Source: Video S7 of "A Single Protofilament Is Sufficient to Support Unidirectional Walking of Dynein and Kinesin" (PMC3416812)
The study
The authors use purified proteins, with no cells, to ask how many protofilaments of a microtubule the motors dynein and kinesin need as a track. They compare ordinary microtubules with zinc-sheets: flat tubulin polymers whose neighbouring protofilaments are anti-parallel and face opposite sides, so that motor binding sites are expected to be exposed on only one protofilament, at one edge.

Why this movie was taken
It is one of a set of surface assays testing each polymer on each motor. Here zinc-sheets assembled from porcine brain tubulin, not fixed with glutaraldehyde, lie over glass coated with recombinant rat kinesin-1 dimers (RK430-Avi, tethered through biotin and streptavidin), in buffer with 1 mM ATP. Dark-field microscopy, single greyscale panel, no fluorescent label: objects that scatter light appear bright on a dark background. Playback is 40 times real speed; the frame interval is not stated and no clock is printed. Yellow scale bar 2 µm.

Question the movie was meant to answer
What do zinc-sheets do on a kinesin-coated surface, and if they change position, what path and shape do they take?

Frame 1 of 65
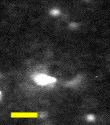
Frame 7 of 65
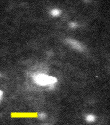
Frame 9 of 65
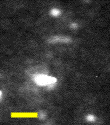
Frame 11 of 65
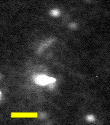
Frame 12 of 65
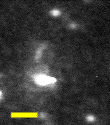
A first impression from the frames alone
Handedness never reverses in over three and a half turns, and could report which face of the sheet is down. Seen: every readable turn is counterclockwise with the same end leading, well away from objects as well as beside them, and also after the probable crossing. Inference from the geometry in the background: if adjacent protofilaments are anti-parallel and face opposite sides, and only an outermost protofilament is usable, a sheet with an even number of protofilaments has one usable edge per face, and turning it over should move the track to the other side relative to travel and reverse the turning. A sheet with an odd number could have two usable edges on one face and none on the other, so it might glide straighter or not bind. A constant sense here would then mean that the sheet never flipped, even while crossing the aggregate. The companion sheet that changed from counterclockwise to clockwise after meeting an object would be a candidate flip.

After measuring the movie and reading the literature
One sheet circles one way; face-reporting claim fails
One flat tubulin sheet pushed by kinesin circles counterclockwise for about three and a half turns, but of the three circling sheets tracked one turns clockwise and one changes sense, and the paper's own structure contradicts the idea that protofilament number sets the usable edge; whether turning sense shows which face is down was never tested.

The tests that would decide this claim, labelling face and polarity and counting protofilaments in circling sheets, cannot be run on these movies. What follows is what the pixels and the paper allow.

Zinc-sheets are flat tubulin polymers with, in the authors' model, one usable track at one edge. Could the sense in which a sheet circles reveal which face is down?

The observation holds for the one sheet in this movie. It turns 3.53 times counterclockwise over 65 frames, and signed curvature is counterclockwise in 59 of 61 windows. The two exceptions, frames 45-46, are where a saturated aggregate hides it. It enters above and emerges below with heading almost unchanged, then resumes the same turn. Length, signal and speed agree before and after. The two ends look alike, so 'same end leading' rests on continuity.

The interpretation is not supported. First, parity: in Figure 1B every helix 12 mark lies on the same lateral side although faces alternate. One edge is therefore usable whether the protofilament number is odd or even, in line with the single kinesin line in Figure S4A. Second, the proposed flip: in Video S8 the sheet makes two counterclockwise loops, passes a faint aggregate, continues counterclockwise, and changes sense only near frame 53, in the open, about 3 µm of path later. Curvature slides through zero, though smoothing would soften a sudden change and a flip would be invisible. Third, the population: Figure 2A plots both senses on kinesin, paths that change sense, and nearly straight ones. Mixed senses alone would also suit mixed faces.

Of three circling sheets tracked, one was counterclockwise, one clockwise and one changed. The explanation I favour, at about even odds, is a bend in the sheet or its leading tip that lasts for several turns but can change. The S3 sheet is bent along its clockwise path in 61 of 67 frames. In this movie the evidence is weak: 24 of 33 frames by one fit, 21 of 42 by another, and a bent body could be a consequence of a bent path. Curved protofilament bundles on kinesin are known to form rotating rings and steer microtubules (PMC5175155).

The source reports circular and figure-eight paths and unsigned curvature, but never scores handedness. The four plotted dynein loops and S3 are clockwise, while kinesin is mixed; these are few, selected and may overlap. This is a sound observation of a known behaviour with an unsupported structural reading.

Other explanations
1. Off-centre single-edge drive turns the sheet, and sense reports face (about 15%). Untested directly. For: kinesin lies on one edge (Fig S4A). Against: Fig 2A kinesin sheets include both senses, near-straight and S-shaped paths; S8 reverses in the open with no visible event; viscous drag on a 200 nm-wide sheet should give little torque against many bound motors (inference). Both senses across sheets is also what this rival would predict for mixed faces, and an unseen flip or twist is not excluded.
2. Parity of protofilament number (about 2%). Contradicted by the source's model: in Fig 1B all 8 helix 12 stars of the sheet lie on the same lateral side while faces alternate. A half-turn about an axis across the sheet flips polarity and face but not left and right, so one edge is exposed for odd or even number. Not tested on real sheets of known number.
3. Chiral motor bias, e.g. sideways stepping (about 13%). Against: both senses on kinesin. A weak bias is not excluded: four of four plotted dynein loops and S3 are clockwise, but few, selected and possibly overlapping.
4. The aggregate guides or tethers the sheet (about 15%). Against: fitted circle centres lie off the aggregate. For: each of the first three loops passes beside it, and it probably deflected the sheet in frames 45-49.
5. Two sheets swapped at frame 47 (about 5%). Length, signal and speed match across it.

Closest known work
Nearest: PMC3416812 (source, opened): circular, curved and figure-eight sheet paths. Next: PMC5175155 (passages opened): kinesin-driven protofilament bundles are highly curved, form rotating sub-micron rings, and a curved bundle at the leading end steers a microtubule in an arc; same idea of bent tubulin pieces circling, different polymer, no handedness or flip found in the passages. PMC5522458 (passages opened): single gliding protofilaments and split tips redirect microtubules; no zinc-sheet handedness. PMC12956854 (abstract only): curved gliding cyanobacteria; an analogy only. Kamimura and Mandelkow, cited by the source for zinc-sheets gliding on kinesin, was searched for but not found, so not checked. Left as new: only signed curvature for three sheets, and the sense change in S8 timed to open ground.

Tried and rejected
Axis-only unwrapping of sheet orientation lost turns when the short sheet looked round (2.75 turns, 12 backward steps); heading from displacement was used instead. A first body-bend fit gave no signal (21 of 42); a ridge fit was then checked on S3 as a positive control. The first S8 tracker stuck on the background and was discarded; the second used hand-read seeds refined to local maxima, so it is not blind, and its frames 39-45 over the faint aggregate are unreliable. End-brightness polarity gave nothing usable. S5 was not tracked. No time calibration was attempted because the frame interval is unknown. Searches for gliding handedness and chiral turning found no other zinc-sheet study.

